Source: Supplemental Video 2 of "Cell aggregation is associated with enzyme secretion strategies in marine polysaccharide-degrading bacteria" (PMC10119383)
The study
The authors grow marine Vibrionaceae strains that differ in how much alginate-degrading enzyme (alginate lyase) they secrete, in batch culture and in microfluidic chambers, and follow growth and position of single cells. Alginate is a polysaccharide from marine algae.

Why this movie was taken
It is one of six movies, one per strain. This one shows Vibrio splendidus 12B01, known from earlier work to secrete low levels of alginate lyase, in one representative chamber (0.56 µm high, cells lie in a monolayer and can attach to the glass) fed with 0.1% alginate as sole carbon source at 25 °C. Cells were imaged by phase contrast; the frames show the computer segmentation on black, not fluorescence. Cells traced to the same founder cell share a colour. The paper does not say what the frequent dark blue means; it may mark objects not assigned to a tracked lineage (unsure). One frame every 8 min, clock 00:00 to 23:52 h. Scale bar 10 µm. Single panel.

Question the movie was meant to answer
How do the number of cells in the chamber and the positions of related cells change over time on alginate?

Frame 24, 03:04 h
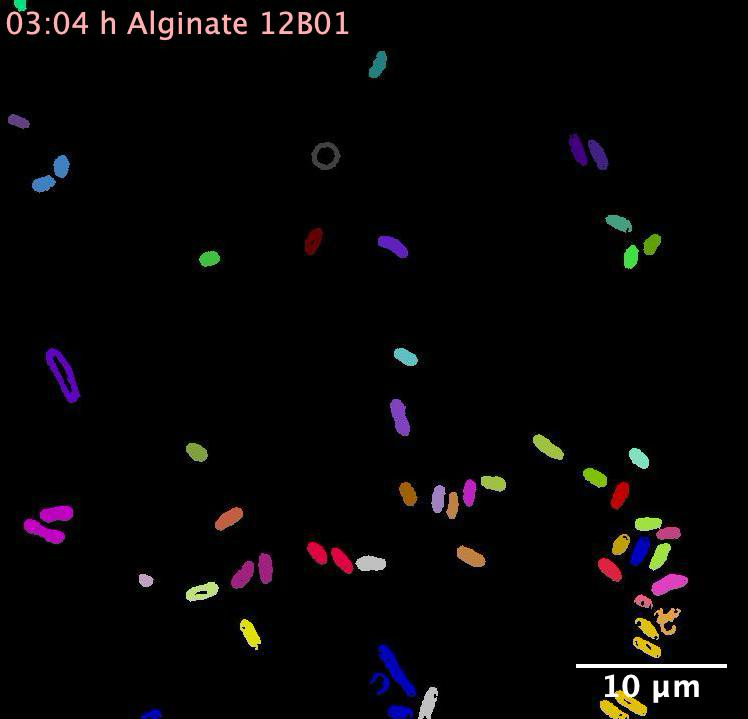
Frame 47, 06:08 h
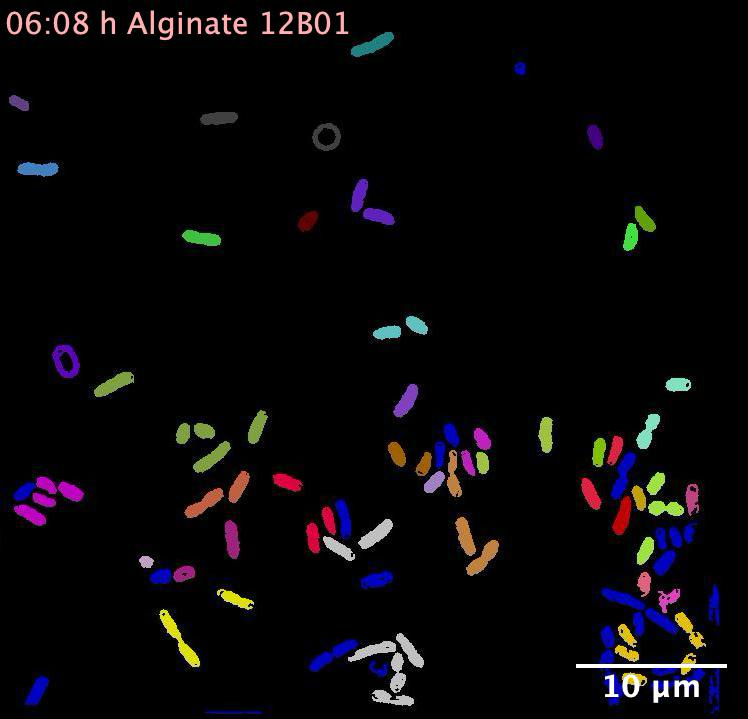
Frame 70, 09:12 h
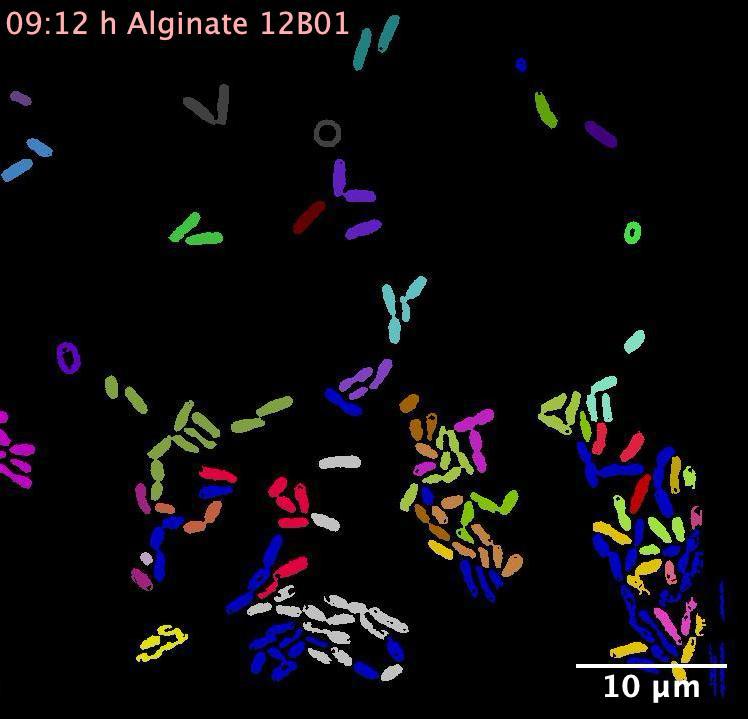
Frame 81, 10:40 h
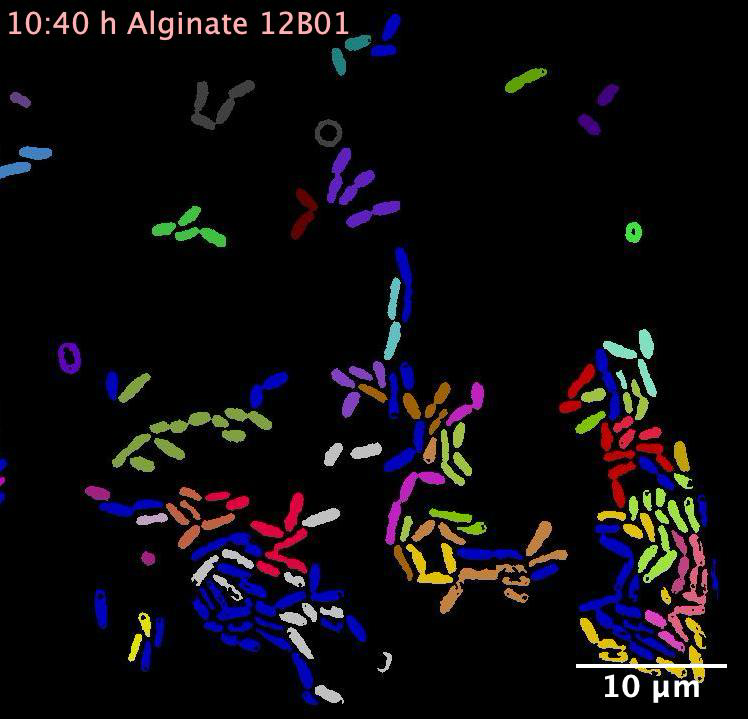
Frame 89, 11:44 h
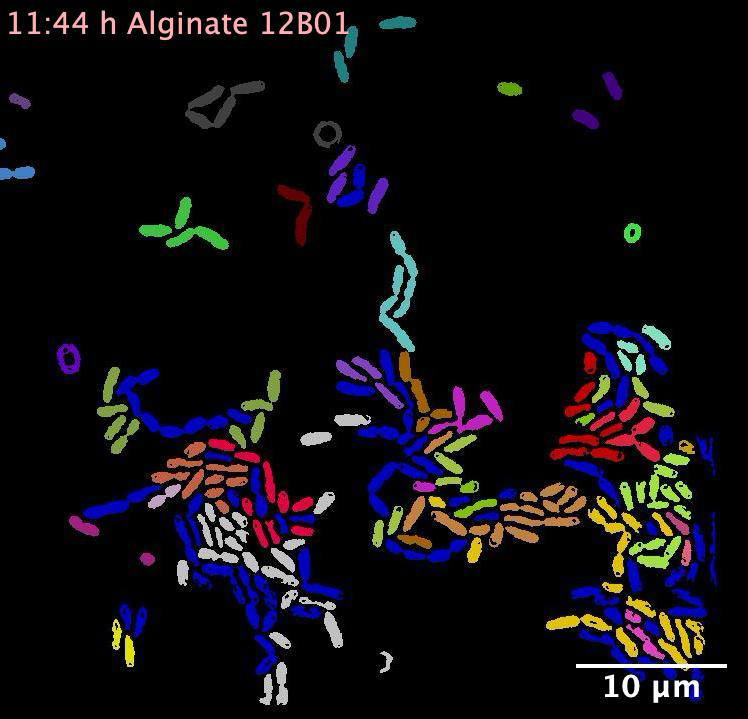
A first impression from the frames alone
An outgrowing chain from the dense patch appears to break up and deliver cells into a separate group. An unassigned end-to-end chain projects from the dense patch by 07:28 and reaches toward the central group by 08:08. By 08:48 the chain is gone. The central group is then larger and holds several cells with labels seen earlier only on the dense side. If real, chaining followed by breakage would move blocks of kin several micrometres and mix lineages, without each cell swimming alone. Note 3 recorded the gain of rods and the chain's break-up, but did not link them as a way to spread. The transfer is inferred, because the chain cells are unassigned and labels can swap on contact.

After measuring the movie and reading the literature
Bacterial chain parts and joins neighbouring group
In one event in one movie, a chain of about seven marine bacteria growing out of a crowded patch touched a neighbouring group, parted near its base and folded into that group, but several of the colours that seemed to prove the move are tracking errors and the cause of the parting is untested.

Untested first: no stopped-flow, non-motile or raw-image data are available here, so why the chain moved and parted is inference. The event was seen once, in 1 of 6 movies.

The movie shows a low-secreting Vibrio splendidus growing as a monolayer on alginate. The first reader guessed that a chain from the dense right-hand patch broke and supplied cells to a separate central group. Viewing every frame confirms this as a physical event. From about 06:48 an end-to-end file of rods hangs from the lower right patch, lengthens and arches toward the central group. At 08:00 a mid-chain cell touches the nearest trio there. One frame later the file has parted near its base, one cell staying with the patch across a gap of about 1.7 µm. The loose arm nearly touches other right-hand cells, then folds against the central group by 08:24. About seven cells, counted by eye, change groups; the outer arm cell moves roughly 5.5 µm. Ignoring colour, one connected mass of 9471 px becomes two totalling 9838 px, and total area grows smoothly. Washout with single arrivals is therefore unlikely, and drift is negligible.

The colour evidence is weak. Chartreuse appears in the central group because the tracker gave it to the arm's outer cell; the true chartreuse pair stayed on the right. Added orange and the moving yellow label are swaps too. One yellow label was in the chain beforehand. Transfer is thus shown by geometry; which founders mixed is inferred.

The likeliest cause is passive: growing cells push outward, touch another group, part at one junction and pack alongside. Flow, recoil or pili may help. Whether the cells were linked, and whether the junction snapped or simply completed division, cannot be told at eight minutes per frame. The groups were joined anyway some 3.5 h later by another arm.

Counts against generality: the full sequence was seen in 0 of 5 other movies. 13B01 twice extends chains that bridge groups without parting. An automatic search gave 16 candidates in three other strains; the three viewed were loose cells or contact flicker and 13 were not viewed.

The source text, Fig. 3 and supplement passages examined do not mention chains or transfer; Fig. 4 and Figs S4-S6 were not opened. Growth-pushed chain loops are known in Bacillus subtilis. I rate this one real instance of known mechanics, useful mainly as a warning about lineage colours at contacts.

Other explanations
(1) Labels only, no movement: rejected for the cells by geometry and area; accepted for chartreuse and the added orange. ~3%.
(2) Chain washed out or retracted, cells arriving singly: contradicted by the frame series and smooth area, though 8 min gaps leave a small chance. ~4%.
(3) Weak flow, thermal motion or elastic recoil moves the chain, especially after parting (arm swings ~3 µm in 16 min): untested, may contribute (~30%, can coexist with growth).
(4) Active pulling by pili or swimming: untested, no evidence. ~10%.
(5) A dedicated dispersal behaviour: ~5%; one event, and it ends in re-aggregation.

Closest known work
Nearest opened: PMC4403855 (passages), Bacillus subtilis bundles of cell chains form loops that push themselves away from the colony by growth. Same: growth of linked cells extends a flexible loop outward. Differs: bundles, up to millimetres, and they 'hardly ever broke'; no docking in another group in the passages read.
PMC13367819 (opened in passages): V. splendidus 12B01 forms tightly packed groups on alginate in shaken culture; no chain transfer in passages read.
Abstract only: PMC6519844 (antibody-enchained bacteria whose links break), PMC6533293 (buckling in chaining B. subtilis), PMC4807362 (aggregates slough off and seed biofilms).
Left as new: a single filmed instance of a chain linking two microcolonies, parting, and staying with the second, in a marine Vibrio. Searches covered titles and abstracts only.

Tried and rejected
Tracking by colour: labels permute along the chain. Central-box area as transfer measure: it includes the chain before contact, so component and window areas were used. Automatic split-merge search as a repeat count: it finds the known event but also gives a false hit in the same movie and flags loose cells, so its hits in 1F111, ZF270 and 9ZC13 are not counted as repeats.

